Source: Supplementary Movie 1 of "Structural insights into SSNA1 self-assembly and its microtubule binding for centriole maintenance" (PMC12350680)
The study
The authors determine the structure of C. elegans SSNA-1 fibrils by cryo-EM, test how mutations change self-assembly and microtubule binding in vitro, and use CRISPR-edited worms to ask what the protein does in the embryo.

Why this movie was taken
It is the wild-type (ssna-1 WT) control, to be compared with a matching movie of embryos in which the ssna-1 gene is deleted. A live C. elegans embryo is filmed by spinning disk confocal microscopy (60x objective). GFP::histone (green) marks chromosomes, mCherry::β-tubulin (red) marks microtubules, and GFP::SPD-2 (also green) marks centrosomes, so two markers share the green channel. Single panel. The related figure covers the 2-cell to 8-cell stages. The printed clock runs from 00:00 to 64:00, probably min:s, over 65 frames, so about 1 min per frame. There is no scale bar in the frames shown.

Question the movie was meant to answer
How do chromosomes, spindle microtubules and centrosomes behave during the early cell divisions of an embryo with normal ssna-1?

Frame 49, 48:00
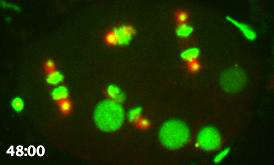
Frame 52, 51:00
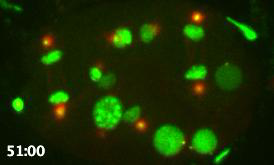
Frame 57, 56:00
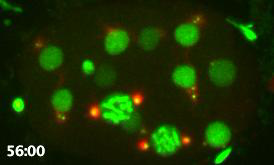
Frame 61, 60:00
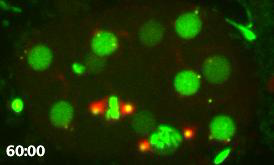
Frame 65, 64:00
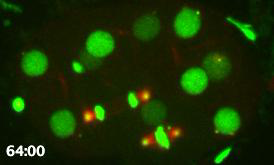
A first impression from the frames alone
One of two separated SPD-2 foci leaves the nucleus alone and comes back. The cell shows two nearby foci at 56:00. By 60:00 one is at the nuclear edge while the other sits more than a nuclear radius away, and at 62:00 it is clearly closer again. EMS showed a similar outlying focus earlier. Only one partner leaves each time, so the two new centrosomes may differ in nuclear attachment or cortical pull, perhaps because of centriole age. Centrosome detachment is reported in embryos without SSNA-1, so a transient normal excursion would matter when scoring it. The earlier EMS case makes a fluorescent speck less likely, but ownership of the spot by this cell is inferred.

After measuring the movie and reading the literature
New sister centrosomes often reach the nucleus separately
In one normal worm embryo, in 4 of 10 centrosome pairs that could be followed after division, one new centrosome was already at the nucleus while its sister was still at least 10 pixels (about 2 micrometres) away, and in three of those four the late one was then seen to reach the nucleus.

When a worm embryonic cell finishes dividing, each centrosome splits in two and both halves normally settle on the new nucleus. The reader saw one half apparently leave and return. The pixels show the spot and its path, but three things count against the wording: it was already the outer focus when the pair first resolved, contact on return is not seen, and it is not unusual in this embryo.

In the focal cell the inner focus stayed at or near the nuclear edge while the outer went from 8.4 to 17.6 px away, about 3.4 um, then approached to 7.0 px before the movie ended. The track has one dim frame, 59, but no other isolated spot lies nearby.

I then counted every wild-type pair whose two foci could be followed. In 4 of 10 the outer focus was at least 10 px out while its sister was within 3 px of the nucleus: ABp, the focal cell, EMS and, at the threshold, an ABp daughter. ABp is larger than the reader's example, at 22.3 px, and comes back to the nucleus within three frames, although its inner focus is clear in only one frame. EMS and the ABp daughter also complete the return. Six pairs did not pass, and a few cells could not be scored. The inner focus arrived first in 9 of 10; in the remaining cell the order was unclear.

This fits staggered capture: the partner that starts closer is captured first, and the other drifts longer. The pull behind the drift is untested here. In print, cortical forces separate mitotic centrioles, and dynein separates sister asters unless the nucleus tethers them. My first idea, that the outer focus returns once its microtubules fade, holds in the focal cell but fails in ABp, which keeps its tubulin. Centriole age cannot be tested without a mark on old centrioles. A torn fragment is unlikely, since such packets lack SPD-2.

The mutant movie cannot decide whether SSNA-1 matters: only two cells were scorable and neither showed a large gap. The source paper shows this strain only in Fig. 1D, at times that miss the focal, ABp and EMS peaks, and gives no distances. The companion study calls detachment a defect in about 15% of mutants, and another study saw none in 87 controls.

What is left as new is small: a count from one embryo, in projection, of a normal delay. It is a caution to score detachment over time. It does not establish a rate, a cause or an age effect.

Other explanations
1. Intrinsic difference between partners, e.g. centriole age (about 5%). Needed test, not possible here: marking old centrioles. For: one partner is late. Against: starting position predicts order in 9 of 10; although order and age could still be confounded.
2. Focal spot belongs to another cell or changes identity at f59 (about 7% for the focal cell). For: dim f59, then the largest step; at f62 17.6 px from the focal nucleus and 20.5 px from C, so distance does not settle it. Against: continuous path, matching two-colour brightness, only such spot in the area, C's visible foci stay at its own edge. ABp, EMS and the ABp daughter do not depend on it.
3. Fragment of pericentriolar material (about 2%). Published packets contain SPD-5 but not SPD-2 (PMC6684319); here the spots carry the green signal. Not tested with a centriole marker.
4. Projection or focus effect (about 1%). Dimming at f59 and f65 is probably focus; a 17-22 px lateral gap cannot be.

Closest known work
NEAREST: PMC10627822 (opened). Same: free movement of sister centrosomes after separation, dynein-dependent, nucleus as tether, zyg-12 loss frees them. Differs: mean sister distances at the 2-cell stage; what I read describes control sisters as sliding on the nucleus. Left as new: only the count and distances of one-sided late capture in 4- to 12-cell wild-type cells.
PMC3722485 (opened): cortical forces and dissolving pericentriolar material separate mitotic centrioles; passages do not follow each partner to the nucleus.
PMC12141670 (opened): companion study, same markers; detachment as a defect in about 15% of ssna-1 deletion embryos; no distance or time rule in passages read; its figures could not be viewed.
PMC6684319 (opened): ABp centrosome inactivation; SPD-2 remains at the two centrioles; packets lack it.
PMC5829501 (opened): pulling forces in centrosome disassembly.
PMC4810093 (opened): detached centrosomes in SUN-1 S43E, none in 87 controls.
PMC10158834 (opened): sperm centriole segregation is stochastic.

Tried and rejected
Focal cell as the extreme or a special case: rejected, ABp reaches 22.3 px. Loss of tubulin haze as the trigger for return: rejected as general, ABp keeps it. Universal one-sided excursion: rejected, 6 of 10 pairs do not pass the test and one shows no clear order. Repeated or spliced frames: none, differences 4.5-8.8. Ownership by C: not favoured. Focal reattachment at f65: only compression ripple found, so not claimed. Membrane contrast: unusable. Not scored because foci were faint, over the nucleus or mixed with neighbours: ABa, P2 (second spot weak and not green), E, C, P3, top AB cells. E's outer focus up to 13.8 px is left out because P3's centrosome is close.

